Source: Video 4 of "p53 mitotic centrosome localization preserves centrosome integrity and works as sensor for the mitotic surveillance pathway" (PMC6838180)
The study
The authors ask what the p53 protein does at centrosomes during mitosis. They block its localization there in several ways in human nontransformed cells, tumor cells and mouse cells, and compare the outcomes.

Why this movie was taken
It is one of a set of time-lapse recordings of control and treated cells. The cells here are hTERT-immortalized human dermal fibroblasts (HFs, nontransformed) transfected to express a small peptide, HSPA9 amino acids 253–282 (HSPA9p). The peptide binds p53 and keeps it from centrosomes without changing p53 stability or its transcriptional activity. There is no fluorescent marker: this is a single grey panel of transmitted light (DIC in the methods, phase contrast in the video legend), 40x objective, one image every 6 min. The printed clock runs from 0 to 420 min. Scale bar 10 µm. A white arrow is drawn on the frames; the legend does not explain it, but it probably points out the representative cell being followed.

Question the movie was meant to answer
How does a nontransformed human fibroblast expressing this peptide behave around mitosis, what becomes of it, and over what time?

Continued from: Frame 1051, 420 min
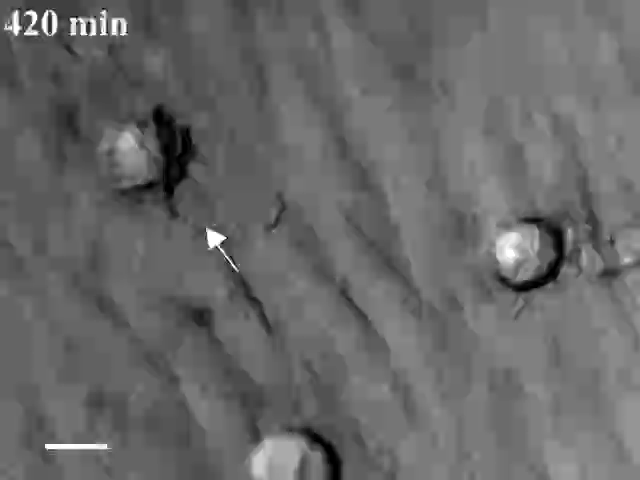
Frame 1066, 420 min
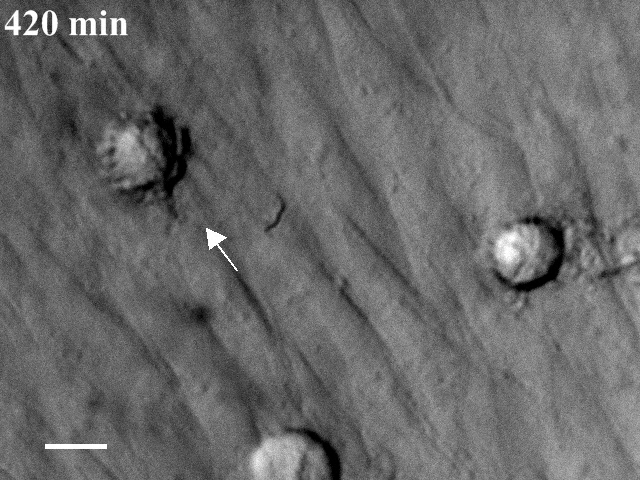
No biological time passes here: the clock stays at 420 min and the same final image only loses its compression blur, so this is a clearer look at the end state. The arrowed fibroblast ends undivided, with small knobs around most of its rim and a coarsely bumpy surface. It is also lopsided: its main body is drawn in to about 11 µm, and thick, folded protrusions crowd one side, bringing the whole to about 14–15 µm. Membrane has therefore been pushed out all round but most on one side, as expected if the actomyosin cortex is contracting and giving way unevenly. Persistent blebbing with a smaller body and no respreading favours apoptosis over slippage, but neither is proven.

The lower-margin fibroblast remains smooth and about 15 µm wide, with the straight dark band still across its interior, so neither rounding nor a probable metaphase state alone produces the blebbed surface; its fate is unknown. The originally blebbed cell is compact and granular beside a cluster of vesicles, and the flat fibroblasts look intact, arguing against general damage to the culture.

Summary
A flat fibroblast normally rounds for mitosis by releasing adhesions and tensing its cortex. Once chromosomes attach to a bipolar spindle, the checkpoint permits anaphase; the cell then furrows and respreads. A neighbouring fibroblast did this: it rounded at about 251–263 min, furrowed by 287 min, and its visible daughter was flat by 317 min.

The arrowed fibroblast began the same way but did not complete it. It was already raised at 0 min and a single sphere by 23 min. An oval body inside it, probably a nucleolus, was lost between 11 and 35 min, as expected on entering mitosis. The cell then stayed smooth, round and undivided for about 354 min. The checkpoint was probably keeping cyclin B–CDK1 active. Small knobs broke its surface at 377 min, and blebs covered it from about 395 to 420 min while its main body shrank to about 11 µm, without furrow or respreading, probably from apoptotic actomyosin contraction.

Another fibroblast rounded at the lower margin from about 347 min and was still smooth at 420 min, with a probable metaphase plate inside. A cell already blebbed at 0 min never recovered. Other flat cells stayed attached.

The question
The movie answers partly. It shows clearly that this fibroblast rounded, failed to divide for about six hours, and then blebbed: it is smooth at 155, 269 and 324 min, first roughened at 377 min and blebbed all over at 420 min. The best reading is prolonged mitotic arrest followed by death in mitosis. The arrest is inferred, since its chromosomes and spindle are unseen; death is probable, since no marker confirms it and recording ends during blebbing. The neighbour's division at 287 min argues against poor culture conditions. In the study's other recordings, a control fibroblast split about 30 min after rounding (Video 1), and a p53-depleted one rounded, failed to divide and broke into blebs after about two hours (Video 2). This makes a link to p53 plausible, but one cell per condition gives no frequency and this movie alone cannot attribute the fate to p53 displacement.

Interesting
1. Two fibroblasts in one field had opposite outcomes: one divided 20–25 min after rounding, the other never did. Peptide dose may differ after transfection. The contrast is certain, the explanation a guess. Co-express a fluorescent tag with the peptide, label histone and centrosomes, and relate dose and pole integrity to mitotic duration.

2. The arrowed cell stayed smooth for hours, then roughened within about 12 min. This fits a threshold crossed after a slow hidden decline: in other arrested cells Mcl-1 is lost steadily over several hours and acts as an apoptotic timer (PMC6120658). I am fairly sure of the abruptness, not the mechanism. Image cyclin B and a caspase reporter together; test caspase inhibition, Mcl-1 stabilization and p53 loss.

3. The originally blebbed cell stayed compact for 420 min, moving with neighbours and not visibly engulfed. It may be a dead cell retained by tethers, possibly after an earlier failed mitosis. Its persistence is clear, its history unknown. Start imaging earlier, with annexin V, a membrane-permeability dye and a chromatin label.

